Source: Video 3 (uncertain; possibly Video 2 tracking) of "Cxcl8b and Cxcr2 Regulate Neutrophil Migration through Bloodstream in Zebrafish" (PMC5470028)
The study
The authors injure the tails of anaesthetised zebrafish embryos at about 56-58 hours post fertilisation, by a mild cut (fin only) or a severe cut (including a little muscle), and test what Cxcl8a, Cxcl8b and the receptor Cxcr2 do in neutrophil migration.

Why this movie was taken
It belongs to the severe-damage morpholino series, described as a zoom of the caudal hematopoietic tissue. Embryos are Tg(BACmpx:GFP)i114 x Tg(fli1a:EGFP)y1, so neutrophils and blood vessels are both green. The embryo is probably a Cxcl8a morphant, but a Cxcl8b morphant cannot be excluded from the file order. Morphants chosen for assays had 2-3 disruptions in intersegmental vessels but intact main vessels. Tracking versions mark passing neutrophils with an arrowhead. Single panel; printed clock 00:00:00 to 00:05:06, 35 frames, so about 9 s apart (methods state 10.5 s). Hours after injury and scale are not given.

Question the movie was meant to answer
Do neutrophils travel through the vasculature during these five minutes, and if so how many?

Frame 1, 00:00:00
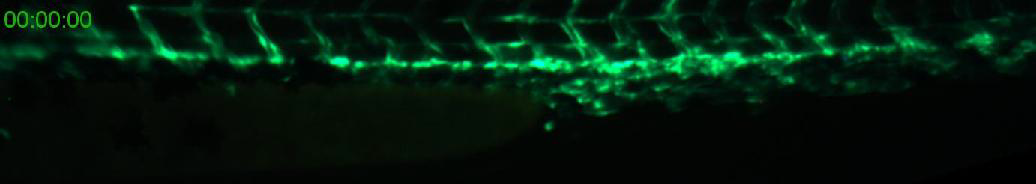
The trunk and tail of this embryo show a blood-vessel network with a blood-forming niche attached. The fli1a reporter outlines endothelium: the main axial vessels run lengthwise, intersegmental vessels climb between the somites, and past the end of the yolk extension the vein region widens into the irregular meshwork of the caudal hematopoietic tissue (CHT). Neutrophils, labelled by the mpx reporter, mature and are held there, mostly in the mesenchyme around the venous plexus [PMC10427629]. In zebrafish generally, wound signals release them, and CHT neutrophils can reach a wound through tissue or through blood [PMC10427629]. The aorta carries blood tailward and the caudal vein returns it toward the heart, so a cell entering the vein would normally circulate before reaching the tail by the aorta.

Cxcl8 acting through Cxcr2 helps mobilise neutrophils. The experiment asks whether, with Cxcl8a (or possibly Cxcl8b) knocked down, severe injury still sends them through vessels.

The bright axial vessel can be followed along most of the field, but its signal is lost over the yolk extension for roughly half an intersegmental spacing, probably behind pigment, though a real break cannot be excluded from a still. Compact bright bodies crowd the CHT and are probably retained neutrophils, but both reporters are GFP, so dense endothelium could look the same. A lone rounded body near the end of the yolk extension is another candidate neutrophil. The wound itself is not evident here, and only movement can identify travelling cells.

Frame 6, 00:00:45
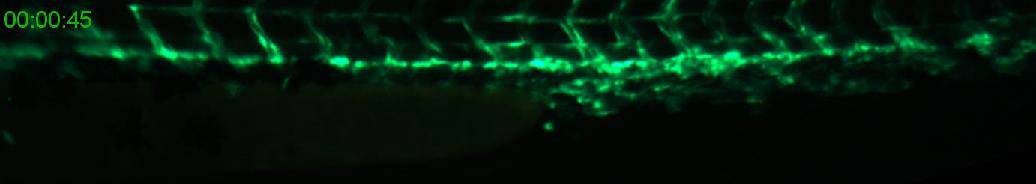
Over these 45 seconds the CHT keeps most of its cells and none is seen passing along the axial vessels, but leukocytes are not idle. In the tailward CHT a small compact body probably shifts headward by about half an intersegmental spacing and settles again near the ventral edge by 00:00:36, as a neutrophil briefly moved along the plexus might. The other bright bodies and the rounded candidate near the end of the yolk extension stay put. That fits retention in the niche, but the interval is too short to separate a block from a pause between departures.

Outside the vessels, one elongated body at the headward edge, over the yolk, shifts slightly tailward and ventrally. A small streak between the bright axial vessel and the yolk extension edges ventrally, and a dimmer body among the intersegmental vessels slides tailward. These are probably leukocytes crawling through tissue, since they move a few micrometres in 45 seconds while the vessels stay still, though their identity is uncertain.

Absence of vascular traffic is weaker evidence, because a freely circulating cell could cross this field between frames about 9 seconds apart. Vessel flow itself remains unproven.

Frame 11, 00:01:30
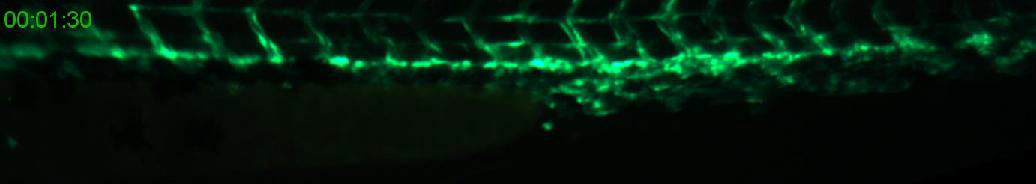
A cell is now probably travelling headward in a vessel, although no arrowhead marks it. A compact body appears at 00:01:03 on the underside of the bright axial vessel, headward of the yolk extension's end. It turns into a smear in one frame and a spot in the next, and covers about two intersegmental spacings by 00:01:30, roughly 5 µm/s at usual somite lengths. That is far too fast for crawling and runs in the direction of venous return, so a neutrophil rolling or slowly carried in the posterior cardinal vein is the likely reading.

In the tailward CHT the small body that settled earlier stays lodged near the ventral edge, shifting only a few micrometres. The other bright bodies in the meshwork and the rounded candidate at the end of the yolk extension keep their places.

The body over the yolk near the headward edge keeps drifting tailward and ventrally, about 10 µm in 45 seconds, and shortens from a streak to a more compact shape, which strengthens the reading of a crawling leukocyte. The small streak just dorsal to the yolk extension rounds up and edges ventrally by only a few micrometres, so it is probably a second crawling cell. A tailward drift alone does not show wound-directed chemotaxis.

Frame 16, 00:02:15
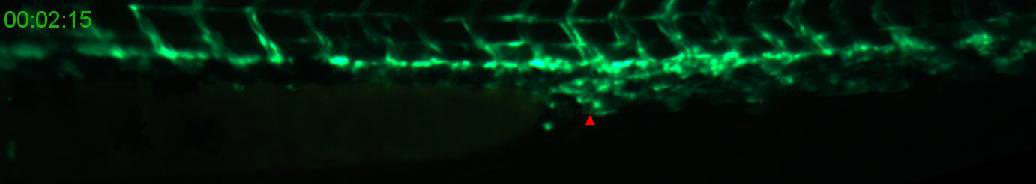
A neutrophil leaves the tailward CHT and is probably carried headward through its venous plexus. It is the small body that had been lodged near the ventral edge, which the authors' arrowhead first marks at 00:01:39. It starts off by 00:01:48, smears as it runs along the ventral meshwork, and is nearly at the yolk extension by 00:02:15. The cell therefore paused for about a minute before it was swept on, although whether it matured there or had arrived from farther tailward is not shown.

The cell covers about five intersegmental spacings in 36 seconds, on average roughly 9 µm/s if somites are of usual length. Its pace is uneven: more than two spacings in each of the two steps after 00:01:48, up to about 18 µm/s, then only about a fifth of a spacing in the last 9 seconds. Bursts and a near stop suggest rolling or intermittent contact with the vein wall, and the headward course fits venous return.

The earlier unmarked cell is last seen faintly at 00:01:39, still heading headward. Vascular passage is thus not abolished in this embryo, while most resident bodies stay put. The candidate leukocyte over the yolk lengthens and shifts mainly ventrally, so its tailward drift was not sustained.

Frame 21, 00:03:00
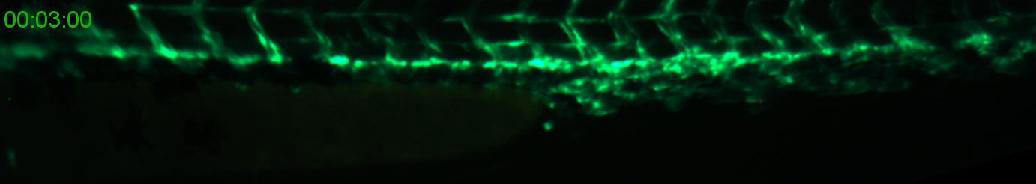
The neutrophil being followed has left the CHT and is probably riding the posterior cardinal vein headward. It passes from the ventral meshwork up over the end of the yolk extension and runs along the underside of the bright axial vessel, at the top of the dim corridor where the vein should lie. It is a faint smear at 00:02:24 and is clearest at 00:02:42 as an elongated body above the arrowhead, which supports a real, moving cell.

The cell covers about 1.6 intersegmental spacings in the first 9 seconds, about 2.5 over the next 18, then less than one. At usual somite lengths that is about 13, 10 and 6 µm/s. Such a varying pace fits flow with intermittent endothelial contact, though pulsing or uneven flow could also explain it. By 00:03:00 it is no longer seen.

A second compact body becomes distinct at about 00:02:42, lodged under the axial vessel just headward of the yolk extension's end, and it stays there. In the mid-CHT another body creeps headward at about crawling pace. A projection or cell also extends dorsally from the axial vessel there, probably a leukocyte. Most other bodies stay put, and the candidate leukocyte over the yolk creeps ventrally.

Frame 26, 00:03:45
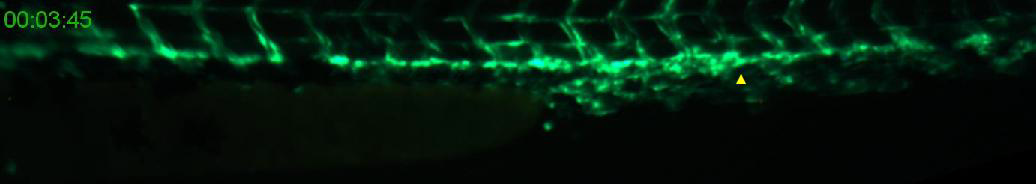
Two cells that had been lingering begin to move headward, one in the CHT and one already beside the vein over the yolk extension. The authors' new arrowhead at 00:03:18, coded differently from the first, marks the body creeping in the mid-CHT just below the bright axial vessel. It is still there at 00:03:27, when it is unmarked. It hardly moves until 00:03:36, then covers about a quarter of an intersegmental spacing in 9 seconds, rising from crawling pace to about 1.6 µm/s if somites are of usual length. Because this cell was already visible while the first marked cell was being tracked, it is not the first one recirculated. It may be working free of the plexus wall before flow takes it.

The second cell, not marked, is the body lodged under the axial vessel just headward of the yolk extension's end. It brightens to 00:03:27, then slips away headward by about 0.15 and 0.3 of a spacing in successive steps. Release of an arrested cell into flow would look like this, though active crawling along the endothelium could start it off.

Most other bright bodies and the rounded candidate beside the yolk extension stay in place. The candidate leukocyte over the yolk keeps creeping ventrally and becomes more compact.

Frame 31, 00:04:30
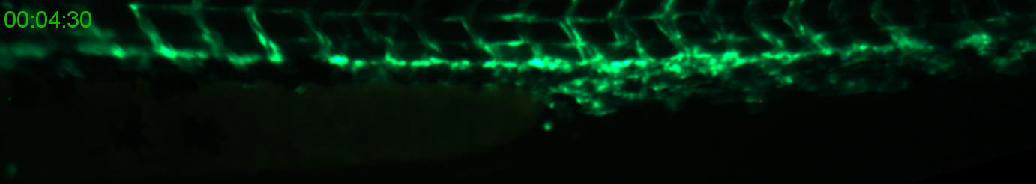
The second marked neutrophil crosses the CHT from the plexus beneath the bright axial vessel to its ventral edge and then arrests. It smears through more than one intersegmental spacing in the first 9 seconds and almost one in the next, roughly 6-9 µm/s if somites are of usual length. From 00:04:03 it only creeps, about 2 µm per frame. A distinct compact body remains at this spot at 00:04:21 and 00:04:30 although the arrowhead is gone, so the cell was not swept on. Fast passage followed by a near stop fits carriage through venous channels and then adhesion to endothelium or lodging in a narrow branch.

Meanwhile the unmarked cell beside the vein runs away headward under the axial vessel. It accelerates from about 0.4 to almost two spacings per 9 seconds, up to about 15 µm/s, and is faint near the headward part of the field by 00:04:30. Its gradual release followed by flow-like speed is the clearest detachment in the movie so far.

Most resident bright bodies stay put. A body in the mid-CHT continues to extend dorsally from the axial vessel, and the candidate leukocyte over the yolk barely moves. Every vascular passage so far runs headward, none toward the tail.

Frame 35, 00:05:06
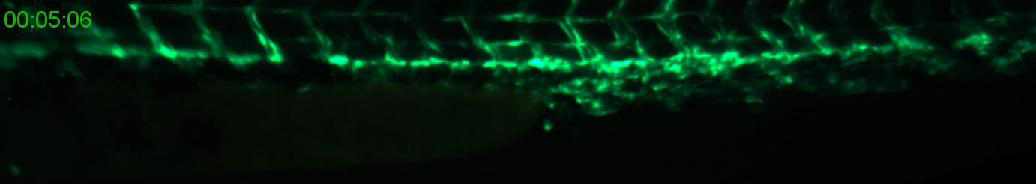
The second marked neutrophil, arrested in the ventral CHT, is released again and probably moves into the entrance of the posterior cardinal vein. Its compact body stays in place to 00:04:39. At 00:04:48 that place is empty and a faint smear extends headward from it. The authors' arrowhead, coded as for this cell, now sits about two intersegmental spacings farther headward, by the end of the yolk extension where the first marked cell passed. A step of that size in about 9 seconds is roughly 16 µm/s at usual somite lengths, similar to the other passages. A third marked cell is therefore not needed.

The arrival is less secure than the departure: a faint small body is present at the marked site to 00:05:06, but a brighter one stood there in the opening frames, so it may be a fixed structure.

Most resident bodies stay put. The candidate leukocyte over the yolk edges tailward. Two small leukocytes between the axial vessel and the yolk extension continue to crawl tailward, each about 25-35 µm over the five minutes. At least four headward runs are now visible, two marked and two not: vascular travel occurs in this morphant, but without a control, reduced mobilisation cannot be judged.

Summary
The CHT of this embryo acts as a neutrophil niche built into the venous network. Endothelium (fli1a) and neutrophils (mpx) share GFP, so bright bodies are identified as cells only when they move. Most bodies in the meshwork, and the rounded candidate at the end of the yolk extension, stayed put throughout (00:00:00 to 00:05:06). Against this background at least four headward runs occurred. An unmarked cell ran under the axial vessel from 00:01:03 to 00:01:39. The first marked cell sat in the tailward CHT for about a minute, then ran through the ventral CHT and along the probable posterior cardinal vein from 00:01:39 to 00:02:51. Another unmarked cell, lodged under the axial vessel, slipped free at 00:03:36 and accelerated headward until about 00:04:30. The second marked cell crept, crossed the CHT from 00:03:45, arrested from 00:04:03 to 00:04:39, and left again at 00:04:48. Pauses and bursts up to about 18 µm/s, faster than crawling, suggest blood transport with endothelial contact. Meanwhile several probable leukocytes crawled outside the vessels. Known biology says Cxcl8-Cxcr2 signalling helps mobilise neutrophils; this movie alone does not test that.

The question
Partly answered. Neutrophils probably do travel through the vasculature. The authors mark two cells, and the single mark at 00:04:48 carries the second cell's code. Two further unmarked runs can be followed in the frames, giving about four, or perhaps three individuals if a run was joined wrongly between frames. Frames 9 s apart can miss freely flowing cells, so the total is probably a minimum. All runs are headward, fitting venous return, and arrival at the wound is not shown. Without control embryos, and with the morpholino uncertain, the movie cannot show whether knockdown reduced mobilisation.

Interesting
1. Cells pause before they run. The first marked cell was lodged for about a minute, the second arrested for about 36 s between two fast steps, and an unmarked cell accelerated gradually from rest to about 15 µm/s. This suggests adhesion to and release from venous endothelium, although narrow channels could also hold cells. Confidence is moderate. Faster imaging with separate neutrophil and vessel colours, a red-cell flow marker and selectin or integrin blockade would test it.

2. Several probable leukocytes crawled through tissue. One over the yolk moved mainly ventrally, at times near 20 µm/min, while two small ones between axial vessel and yolk extension went tailward by about 25-35 µm in five minutes. In other work, wound-bound neutrophils average about 15 µm/min and CHT neutrophils use both tissue and vessels [PMC10427629]. I am fairly sure they move and unsure what they are; macrophages are possible. Combining mpx and mpeg1 reporters, and comparing uninjured siblings, would identify them and show whether injury biases their paths.

3. Nearly all CHT bodies stayed while a few left, so departures look sporadic. The lodged cells may have been newly released or may have paused during circulation. Confidence is low, because none was seen crossing the vessel wall. Photoconverting CHT neutrophils, then following them for hours in control, Cxcl8a and Cxcl8b morphants, would separate release from recirculation.

